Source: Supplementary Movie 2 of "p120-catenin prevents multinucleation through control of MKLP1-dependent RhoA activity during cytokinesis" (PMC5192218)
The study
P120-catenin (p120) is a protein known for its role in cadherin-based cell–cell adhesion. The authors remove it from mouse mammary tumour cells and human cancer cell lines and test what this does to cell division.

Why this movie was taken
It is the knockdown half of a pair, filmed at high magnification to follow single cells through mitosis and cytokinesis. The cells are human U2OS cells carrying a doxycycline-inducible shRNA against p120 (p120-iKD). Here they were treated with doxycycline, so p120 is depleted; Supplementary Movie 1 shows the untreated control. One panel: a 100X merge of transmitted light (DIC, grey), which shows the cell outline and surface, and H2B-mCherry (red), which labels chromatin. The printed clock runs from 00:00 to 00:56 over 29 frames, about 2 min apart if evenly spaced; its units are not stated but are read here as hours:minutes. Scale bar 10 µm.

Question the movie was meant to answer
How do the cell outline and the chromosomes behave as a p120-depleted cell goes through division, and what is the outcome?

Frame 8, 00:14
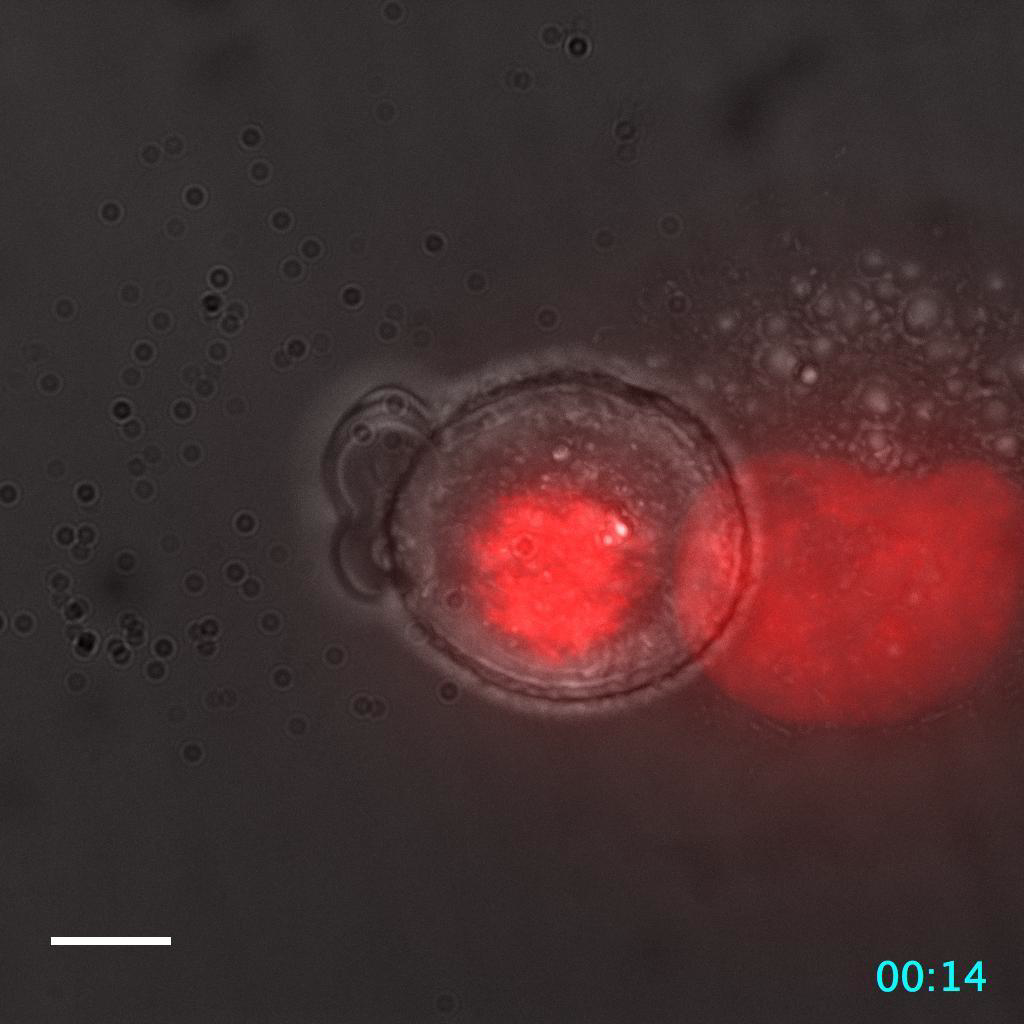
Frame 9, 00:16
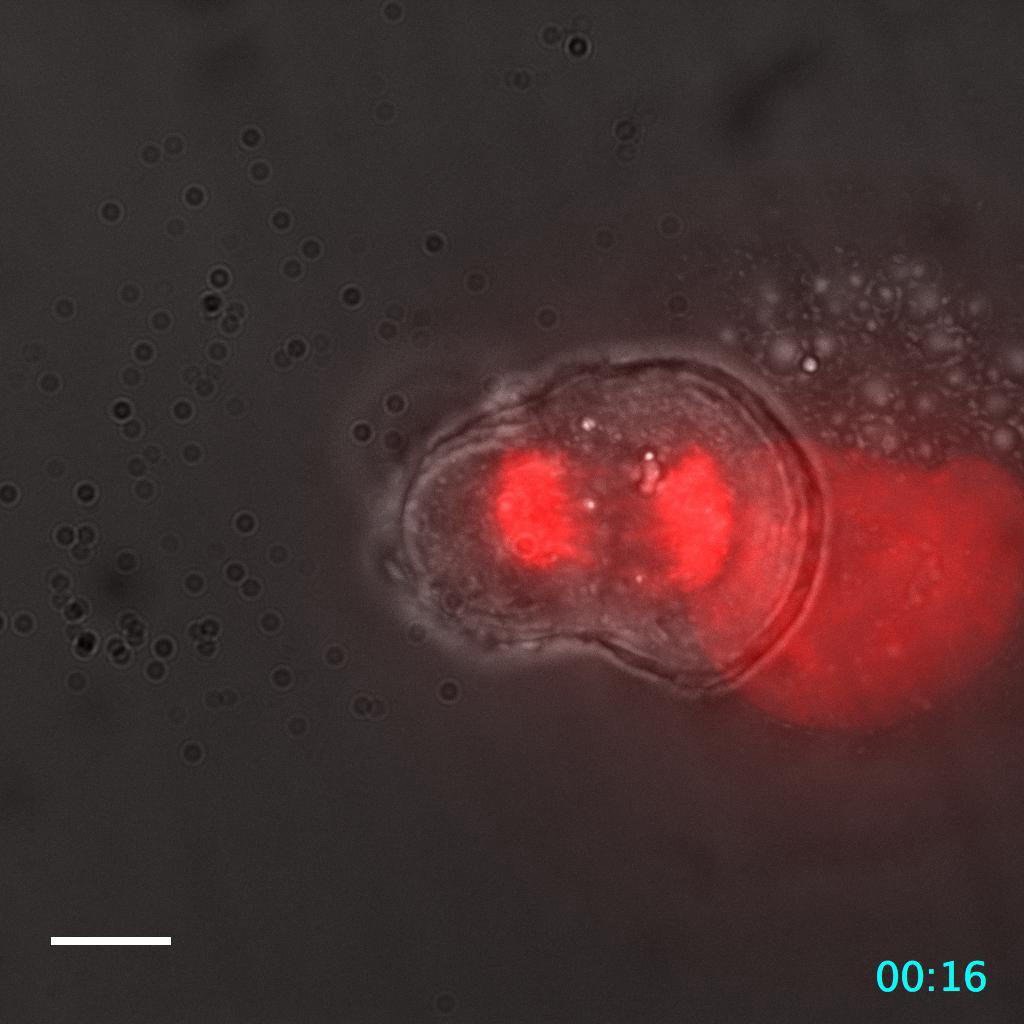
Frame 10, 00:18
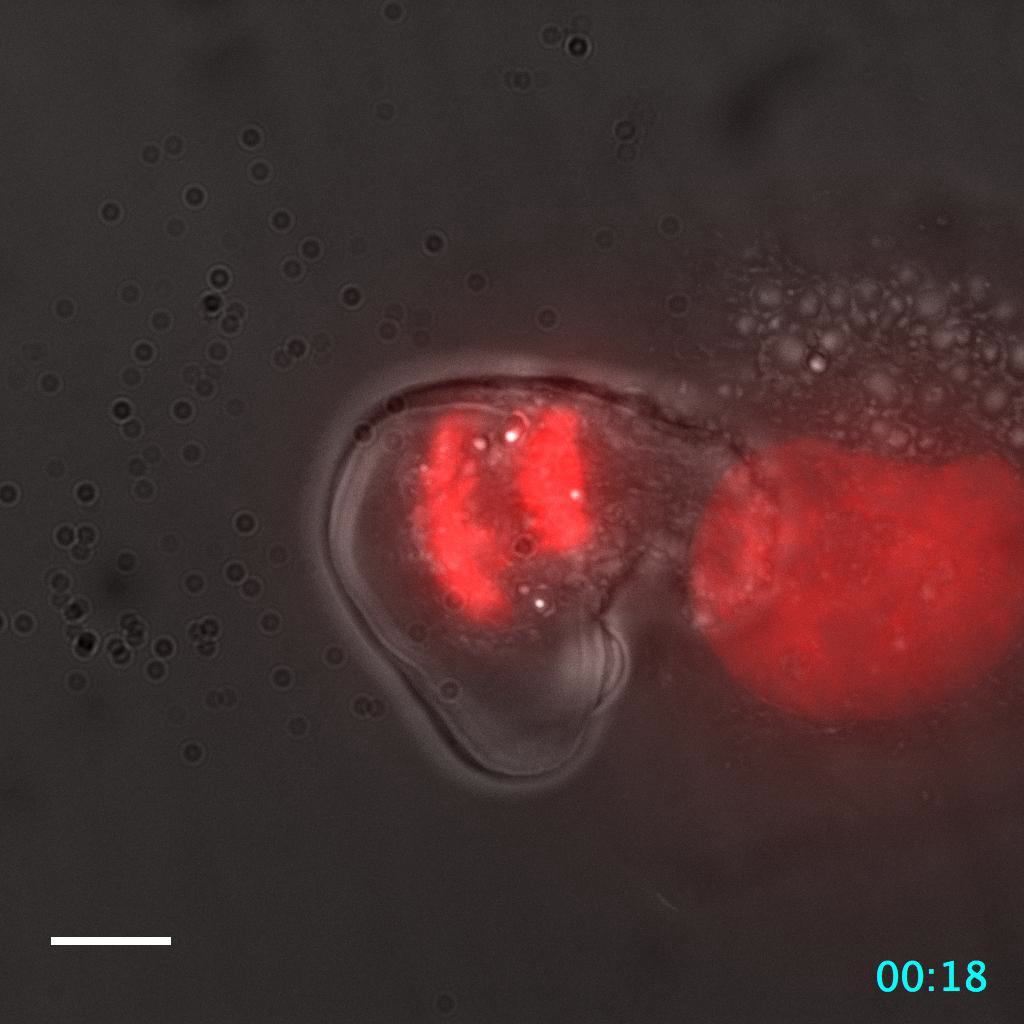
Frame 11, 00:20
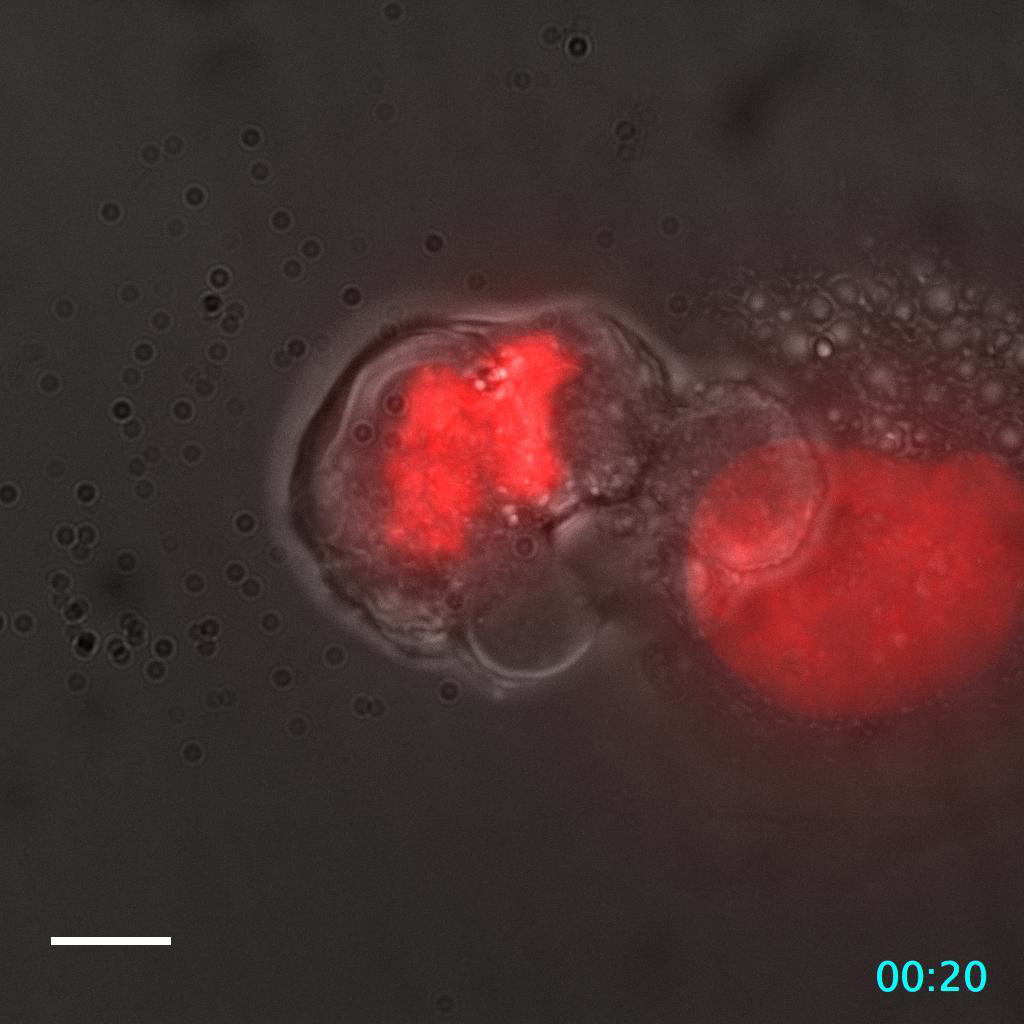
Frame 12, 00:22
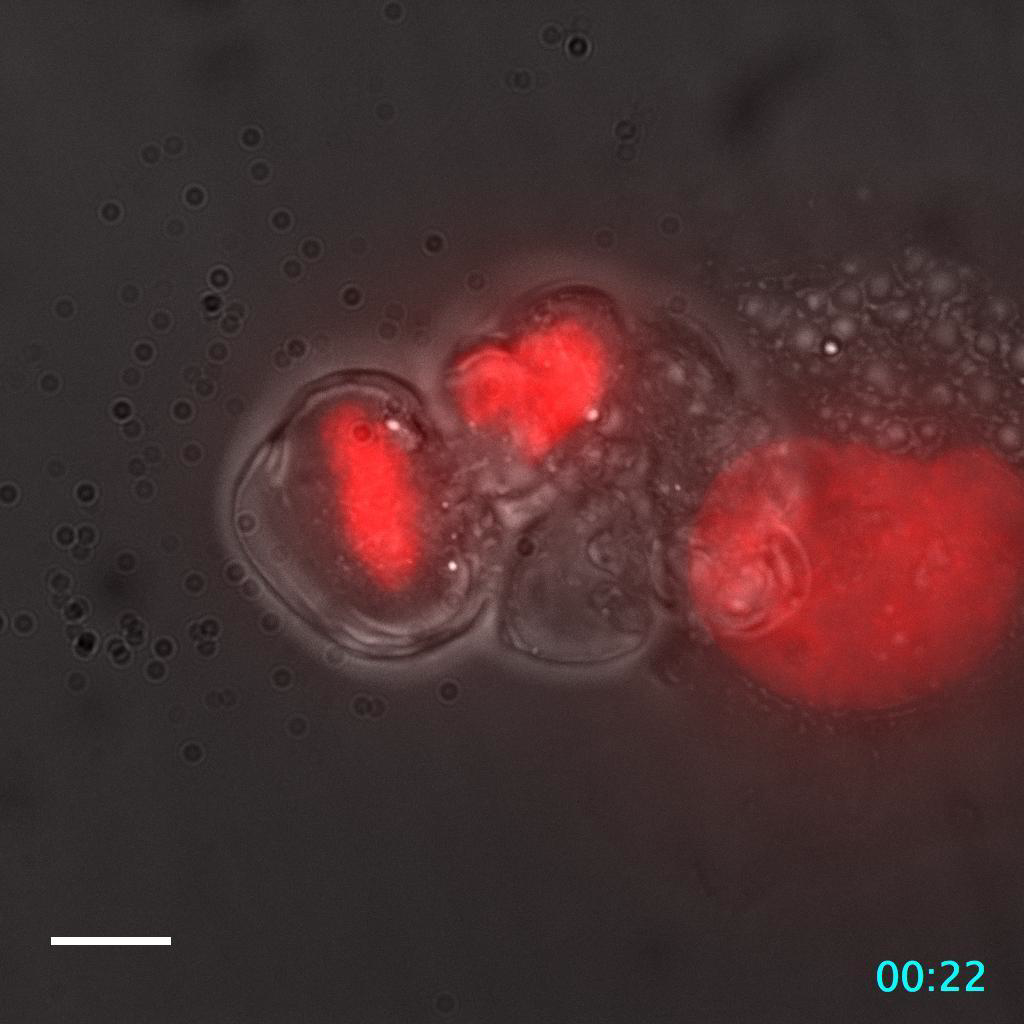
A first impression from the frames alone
The anaphase apparatus appears displaced and compressed, then recovers. Seen: the sister sets are about 12 µm apart at 00:16 and about 8.5 µm apart at 00:18, when both lie in one swollen half. They touch or overlap at 00:20, then lie about 16 µm apart with a constriction between them at 00:22. No chromatin bridge is visible later. Inference: cytoplasmic flow may push the sets together against the spindle midzone, which then re-extends and re-specifies the furrow. If so, the midzone stays mechanically intact and keeps instructing the equator while the cortex fails. Tilt or rotation could account for some or all of the apparent approach.

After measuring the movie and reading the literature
Separated chromosome sets close in, then part
In two of two filmed dividing cells lacking p120-catenin, but in neither of two control cells, the already separated chromosome sets came back to about half to two thirds of their distance within 2-4 minutes and then parted again, probably because a contracting cell surface pushed them.

What could not be tested comes first: there is no 3D, no flow marker and no spindle or midzone label in any movie I scored. Cause and midzone behaviour are therefore inference.

What is seen is clear. In the main cell the H2B sets are 13.4 µm apart at 00:16, 8.2-8.7 µm at 00:18, about 7.5 µm and touching at 00:20, and 16.5 µm at 00:22. A second p120-depleted cell goes 11.4, 10.3, 6.6, 14.4 µm in consecutive frames. The dip occurs in 2 of 2 scorable knockdown cells and 0 of 2 controls, whose largest fall is 8%. Four cells are few.

Tilt is the chief worry. In main frame 10 both plates are thin, near-parallel bars. If they are discs, their width limits foreshortening to 7-16%, against a 37% fall. The bound is looser in frame 11 and in the second cell, where one plate is teardrop-shaped, and a large depth offset is not excluded.

The likely cause is a cortical push. In the actin movie (one cell) the brightest patch lies in the lower, upper, then lower lobe at frames 5, 6 and 7, and both sets move away from it in 3 of 3 steps. In the control actin cell it stays within 0.7 µm of the midpoint between the sets. In the main movie, as the right half collapses, the right set moves about 12 µm left and the left set about 6.5 µm. But strong compression followed only 1 of the 3 actin steps (+1.1, -1.1, -3.7 µm), and at frame 5 the nearer set moved less. A sweep is therefore better supported than a squeeze, and compression needs uneven pushing.

The first reader's further claim, that the midzone stays intact, re-extends and re-specifies the furrow, is untested. A constriction between the sets at frame 12 fits it, and also fits passive return flow. Recovery speed is near the fastest control step and decides nothing.

The source paper reports membrane, RhoA and actin oscillations. Its Fig. 3d prints the close and re-parted states, with arrowheads on the membrane; in the passages read the sets' return is not described. The nearest papers I opened are unstable furrows after anillin mutation and backward chromosome movement under calyculin A. What remains new is the measured close-in-and-part sequence in these two cells: a new case of a known kind. Tubulin, PRC1 and H2B in 3D would settle it.

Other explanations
1. Projection or tilt as the main cause (about 15%). For: single planes, visible 3D tumbling, tilted plates even in control Movie 1, and loose tilt bounds in main frame 11 and Movie 6 frame 7. Against: main frame 10 allows only 7-16% foreshortening against a 37% fall. A depth offset of about 10 µm between parallel plates is not excluded.
2. Bending, rotation or sliding past each other, rather than axial compression, as the main cause (about 13%). For: plates diverge in angle after recovery (frame 12, +15 against -72 degrees); in Movie 6 frame 7 the normal separation differs by plate (6.6 and 5.2 µm). Against: in main frame 10 the plates are nearly parallel and the normal separation itself falls to about 8 µm.
3. A spindle-intrinsic cause, such as a weak central spindle or non-cortical backward movement (about 6%). For: p120 binds MKLP1; calyculin A moves chromosomes backward without needing actin or myosin. Against: both sets move together, away from the bright actin lobe, in 3 of 3 steps.
4. Segmentation, saturation or drift (about 1%). Against: several thresholds agree and the dip is visible by eye.

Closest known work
Opened in passages:
- PMC5192218 (source): same cells and oscillating cortex; the approach is visible in Fig. 3d but I found no description or measurement of it.
- PMC5230765: anillin loss or S635A gives oscillating furrows and binucleate cells, the nearest cortical match; no set-to-set reversal in the passages read.
- PMC1847834: calyculin A makes segregated chromosomes move back toward the equator, sometimes regrouping, with failed cytokinesis; the nearest chromosome match, but a drug effect in crane-fly spermatocytes, on individual chromosomes, without need for actin or myosin, and no re-parting in the passages read.
- PMC2923620: dLRCH loss (and Moesin loss, as cited there) destabilises the mitotic cortex and mispositions the spindle.
- PMC8065111: polar actin clearance is needed for a stable furrow.
Not opened (abstract or opening in search only): PMC4557309, centralspindlin-PRC1 and central spindle resilience; PMC9167299, nuclear p120 and chromatid segregation. Recalled, not opened, a lead only: Sedzinski and colleagues 2011 on polar contractility.
What is left as new: the measured close-in-and-part sequence of whole sister sets in two p120-depleted human cells.

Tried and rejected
First segmentation of frame 9 was cut by the crop and redone; one script failed. Fixed thresholds failed on bleaching Movie 6 from frame 9 on, so relative thresholds were used. Tilt alone was tested by plate width and found insufficient for main frame 10, less clearly for frame 11 and Movie 6. Recovery speed was tried as a test of active re-extension and dropped, since a control separates nearly as fast. "Every swing compresses" was rejected: 1 of 3 actin-switch steps did so strongly. Movie 4 was too coarse. Eight literature searches were run (34-36 include repeats on the same theme); none returned this sequence.

